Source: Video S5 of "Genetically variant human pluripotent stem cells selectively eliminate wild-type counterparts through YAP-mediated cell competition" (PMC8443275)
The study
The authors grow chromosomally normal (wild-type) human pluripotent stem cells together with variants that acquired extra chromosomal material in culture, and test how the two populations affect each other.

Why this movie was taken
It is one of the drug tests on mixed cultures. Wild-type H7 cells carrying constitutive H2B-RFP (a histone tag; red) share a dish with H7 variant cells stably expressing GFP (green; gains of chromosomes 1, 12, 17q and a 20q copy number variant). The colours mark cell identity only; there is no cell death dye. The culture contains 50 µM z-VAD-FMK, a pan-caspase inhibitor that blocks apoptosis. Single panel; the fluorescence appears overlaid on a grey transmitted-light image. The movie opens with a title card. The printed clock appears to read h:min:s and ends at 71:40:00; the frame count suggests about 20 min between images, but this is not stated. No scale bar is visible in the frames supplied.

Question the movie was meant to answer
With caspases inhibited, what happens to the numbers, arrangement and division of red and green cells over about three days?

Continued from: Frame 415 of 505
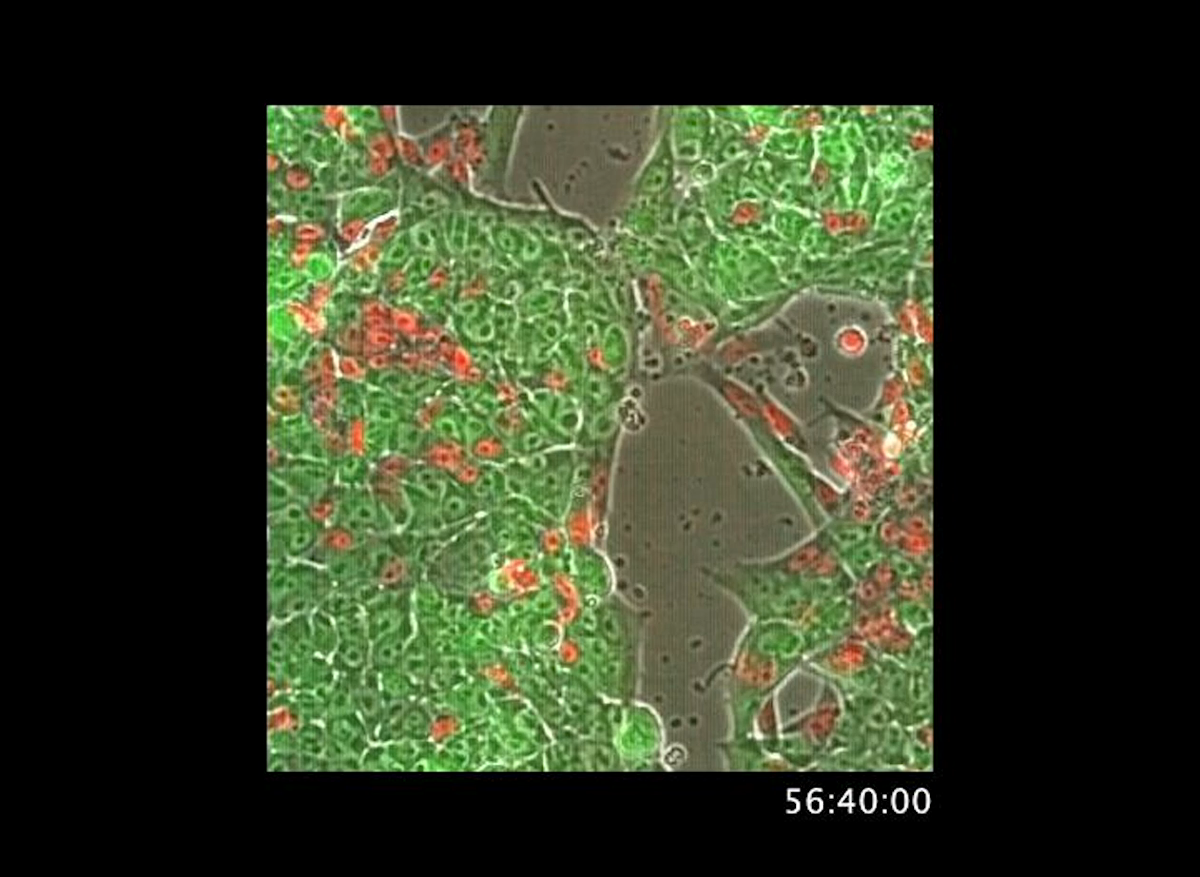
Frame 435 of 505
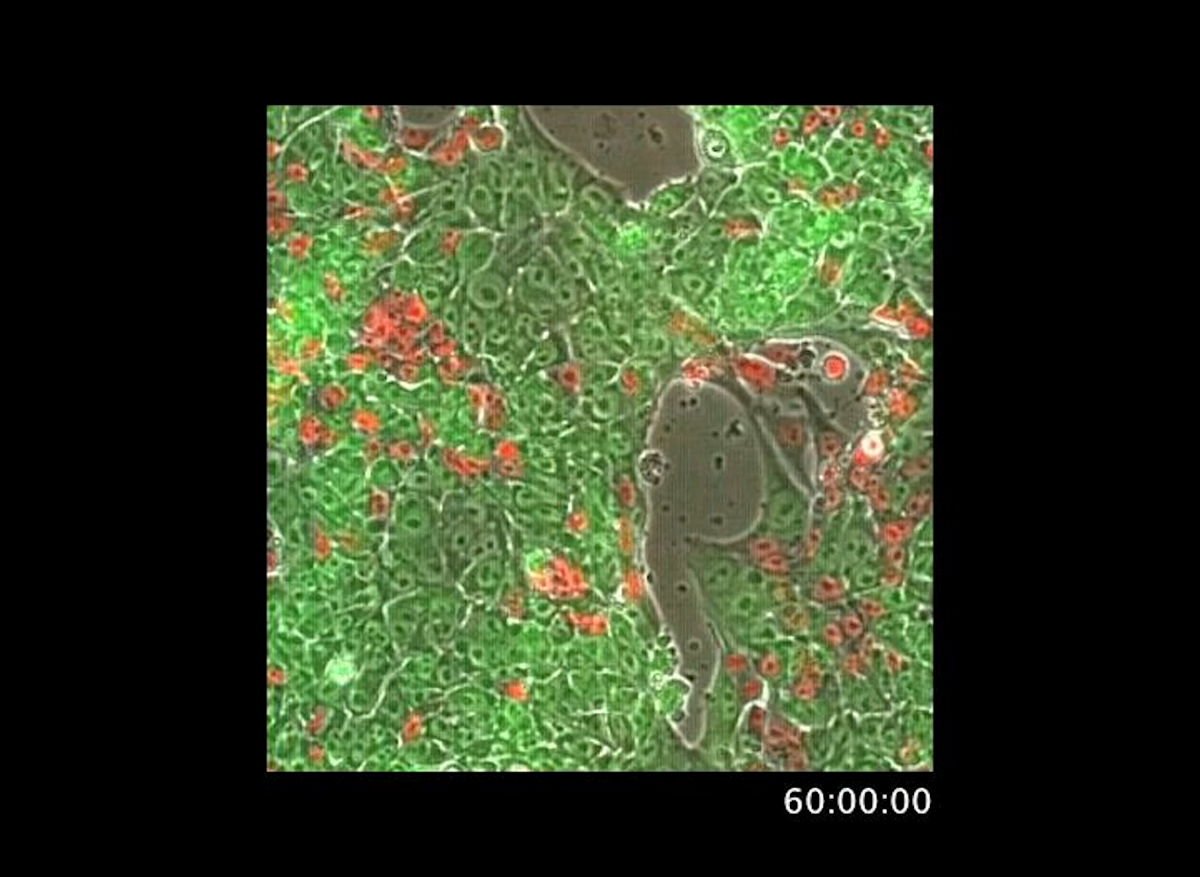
The colonies have become one continuous sheet that is now closing its remaining gaps. Variant fronts advance into the central gap from both sides, and its angular edge smooths into a taut arc by 58:50, probably through margin crawling plus actomyosin tension along the edge. The small hole in the right-hand colony is nearly sealed by 57:50. Around the fused upper seam, some variant cells become broader and dimmer in GFP, so flattening as well as division probably covers area. A round variant cell in the right-hand colony at 58:20–59:00 flattens by 59:30 into one broad cell without daughters. A wild-type nucleus lies inside its outline and then emerges beside it by 58:50, so close overlap or a brief cell-in-cell contact fits better than mitosis. Another round, bright variant cell drifts over the left sheet from about 58:10, probably extruded.

Wild-type cells join this closure: nuclei spread along the thickening bridge, and others lie stretched along the left front. About five still divide; one beside that round cell forms a plate at 58:30 and has two daughter nuclei by 58:40. Inside the left colony, the wild-type band contracts into a rounder clump, as sorting or lateral compression would produce. In the right-hand cluster, fragmented H2B-RFP bodies thin by 60:00, leaving intact, spaced nuclei, so the damage I described stayed local. The detached cell remains round as its pocket shrinks.

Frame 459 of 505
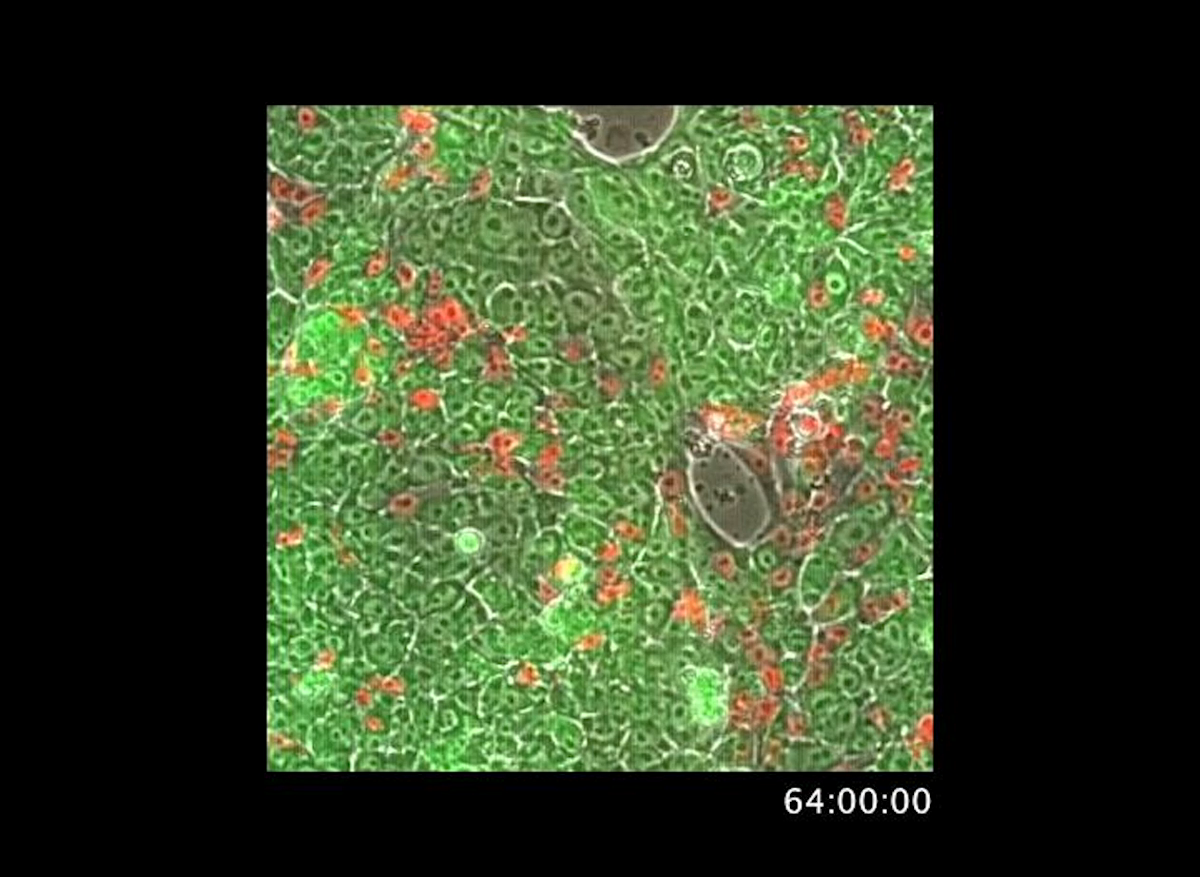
The sheet is nearing confluence, and its central gap closes like a zip. The narrow lower arm seals first, between 61:20 and 62:40, leaving a small, smooth oval by 64:00. Opposing margins probably join through new cadherin contacts, while crawling and actomyosin tension draw the rest shut. The left sheet also shifts bodily toward the gap, carrying its wild-type clump with it, so collective movement contributes besides division.

Wild-type cells persist, and one is caught stretched along the sealing seam. Their divisions have become scarce: only about three clear metaphase plates form in these four hours, at 60:50, 61:50 and 63:30, although more than a hundred wild-type nuclei are in view. The compact group below the main clump scatters into smaller groups, another case of reversible compaction. The detached H2B-RFP cell loses its pocket as wild-type neighbours press around it, but it stays round.

Variant cells are stressed too: blebbing cells at the lower margin become a bright, lasting mound, probably piled-up or extruded. One variant cell at the hole's edge rounds up at 61:50–62:00 and is gone by 62:40, which fits mitosis. The round variant cell over the left sheet is probably the one seen since 58:10: it slides across its neighbours, shifts by more than a cell width between 61:10 and 61:20, then holds its place to 64:00. That mobility suggests a cell lying on top of the sheet, extruded rather than held in mitosis.

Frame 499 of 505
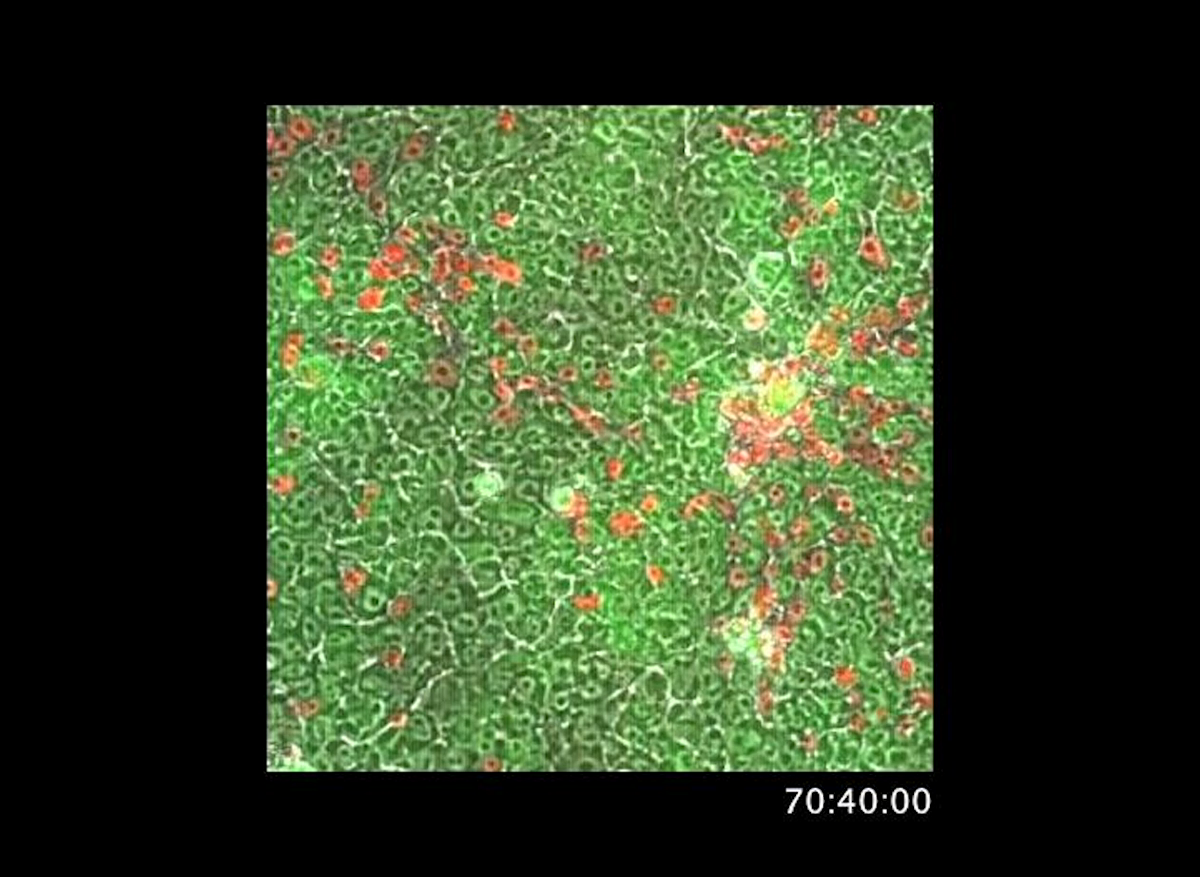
The sheet completes its closure and then keeps crowding. The last central hole shrinks to a sliver by 65:10 and is gone by 66:10, while wild-type cells that lined it stretch around its rim and join the seal, so they can still adhere and remodel. With no free space left in view, variant nuclei look smaller and more tightly packed, probably because division continues after spreading stops. Wild-type cells now show no clear metaphase plate, although small, crowded nuclei could hide some, so their division has fallen to a low level as the sheet became confluent.

Pressure seems to escape upward locally. Wild-type cells at the sealed site heap into a bright, granular mound where both markers overlap from 68:30, as piling or extrusion would produce, and the detached cell can no longer be told apart within it. The round variant cell persists to 70:40, over nine hours after it came to rest, which rules out ordinary mitosis.

Elsewhere the main wild-type clump loosens into chains and single nuclei. Wild-type cells thus survive as a scattered minority under caspase inhibition; survival alone does not show how much of it is due to z-VAD-FMK.

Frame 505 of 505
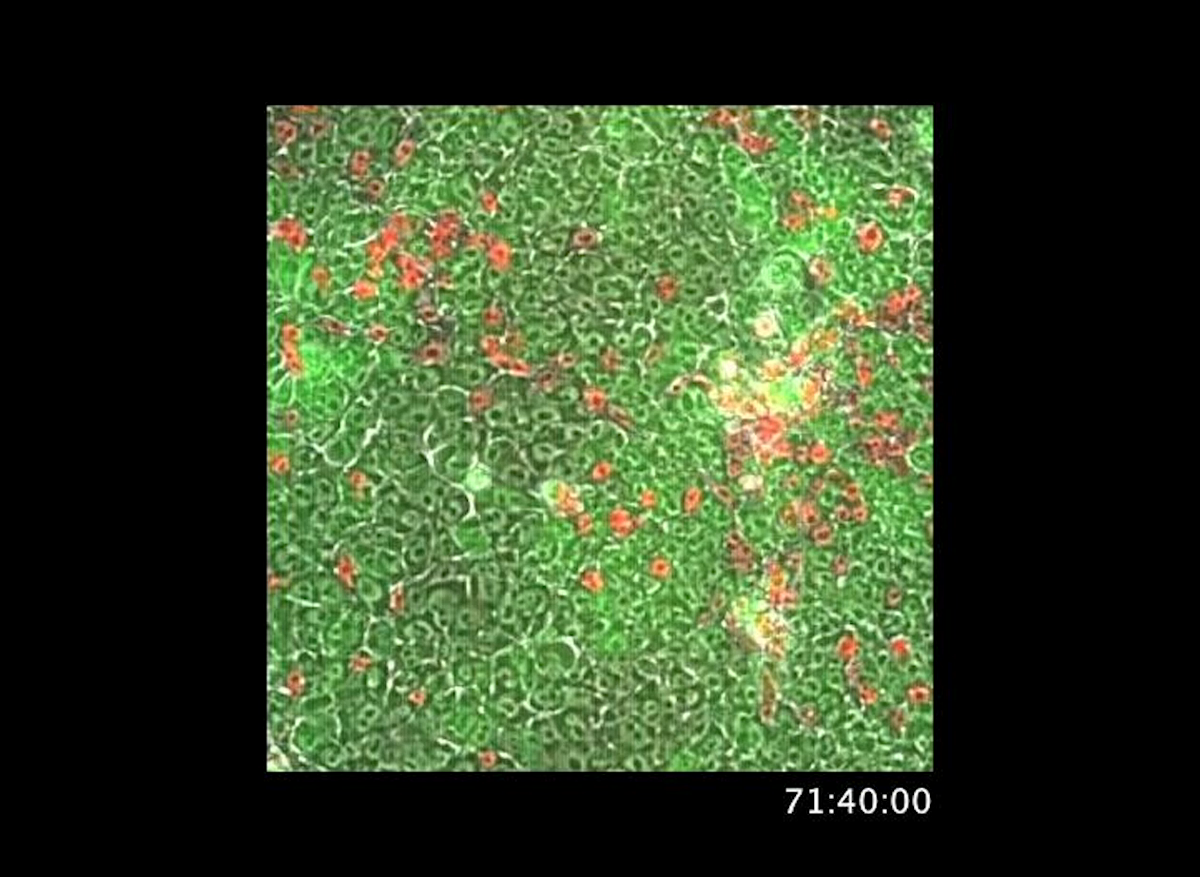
The confluent sheet keeps rearranging although it has no open space left in view. Wild-type cells still change shape within an hour: one drawn out beside the central mound shortens into a compact oval by 71:20, and chains near the main clump bunch and shift, probably as junctions exchange under crowding. Bright clefts between variant cells lengthen into arcs on the left, perhaps where packed groups pull or buckle against each other.

Crowding relief stays local. The central mound spreads sideways, and rounded bodies become distinct at its margin by 71:30, consistent with extrusion; the lower mound gains more H2B-RFP and GFP overlap. The long-rounded variant cell persists beyond ten hours, so caspase inhibition may let damaged or extruded cells linger, though its viability is unknown.

After three days, variant cells occupy most of the sheet, yet many intact, flat wild-type nuclei remain. In the study's companion movie of wild-type and variant cells without the inhibitor, rounded, refractile wild-type cells accumulate by the dozen from the first day, and few flat wild-type nuclei are visible at this same time. The contrast suggests that caspases carry out much of the wild-type loss. That comparison rests on one field each, with different magnification and starting layout. Blocking caspases did not prevent variant predominance or all local damage here.

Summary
Human pluripotent stem cells live as cohesive epithelial islands in which division, spreading, junctional tension and cell loss together decide who occupies the dish. Wild-type and variant cells began as mixed islands on mostly open substrate. An early bridge snapped within two hours, and a breakaway group blebbed, re-spread while still isolated by 10:40, blebbed again and calmed as it merged with a colony by 16:00. By 21:20 the islands were spreading, with some wild-type cells pressed together among variants, yet wild-type cells divided often, most frequently between 20:00 and 40:00. From about 35:00 to 50:00, dense variant sheets filled much of the new area, while wild-type clumps repeatedly formed and loosened. The colonies joined between 50:00 and 60:00, helped by stretched wild-type cells, and the last central hole closed by 66:10, probably through crawling, edge tension and division. Packing then increased, wild-type divisions became rare, and mixed mounds of piled-up or extruded cells grew. At 71:40 many intact, smaller wild-type nuclei remained scattered through a predominantly variant sheet.

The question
The movie answers most of it. Numbers: with caspases inhibited both populations grow. Countable wild-type nuclei rise from about 30 at the start to about 55 at 20:00, 90 at 50:00 and 110 at 60:00, then level off at roughly 110–130 (clumps make these undercounts, and cells cross the field's edge). GFP-filled area rises from about a sixth of the field to a quarter at 21:00, half at 50:00 and nine-tenths by 70:00, while variant cells become smaller, so variants expand more. Arrangement: wild-type cells persist as changing clumps, chains and single nuclei rather than disappearing. Division: wild-type mitosis is directly visible, as H2B-RFP plates that split into two daughters. At least a dozen occur before 20:00, about thirty between 20:00 and 40:00, about twenty between 40:00 and 60:00, and three after 60:00, the last near 63:30. Relative to the nuclei present, that is a fall of several-fold at confluence, though crowding may hide some. Variant division cannot be counted the same way because GFP does not mark chromatin.

In the companion movie of the same kind of mixture without the inhibitor, rounded, refractile wild-type cells accumulate by the dozen and few flat wild-type nuclei remain at three days; here such cells are rare for most of the movie. This supports caspase-dependent killing of wild-type cells. It is one field each, with different magnification and starting layout, so the size of the rescue is not established.

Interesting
First, blebbing reversed, once in isolation and later, lastingly, in a colony. Human pluripotent cells are known to bleb without caspase activity and to stop when they attach (PMC6414319), so adhesion to substrate, to neighbours or both could restrain myosin contractility. I am confident of the reversal, but not of its cause. Test with myosin and E-cadherin reporters, ROCK inhibition, E-cadherin blocking and laminin, with and without z-VAD-FMK.

Second, wild-type crowding was reversible but division was not sustained: clumps loosened by 32:00 and again before 50:00 and 71:40, yet wild-type metaphases nearly vanished at confluence. With death blocked, crowding may limit wild-type cells by slowing their cycle. I am fairly sure of both observations, less so of the link. Track nuclei with a cell-cycle and YAP reporter in both populations at varied densities, including wild-type alone.

Third, some rounded cells lingered: a detached wild-type cell kept H2B-RFP from about 23:40 until at least 64:00, and a variant cell, probably lying on top of the sheet, stayed round for over ten hours. A wild-type nucleus also sat within a rounded variant rim for about three hours (43:20–46:20). Blocked apoptosis may leave damaged or engulfed cells standing. Persistence is clear; viability and engulfment are not. Test with mitochondrial potential, membrane-integrity dyes, a membrane marker in three dimensions and necroptosis inhibition, against untreated cultures.

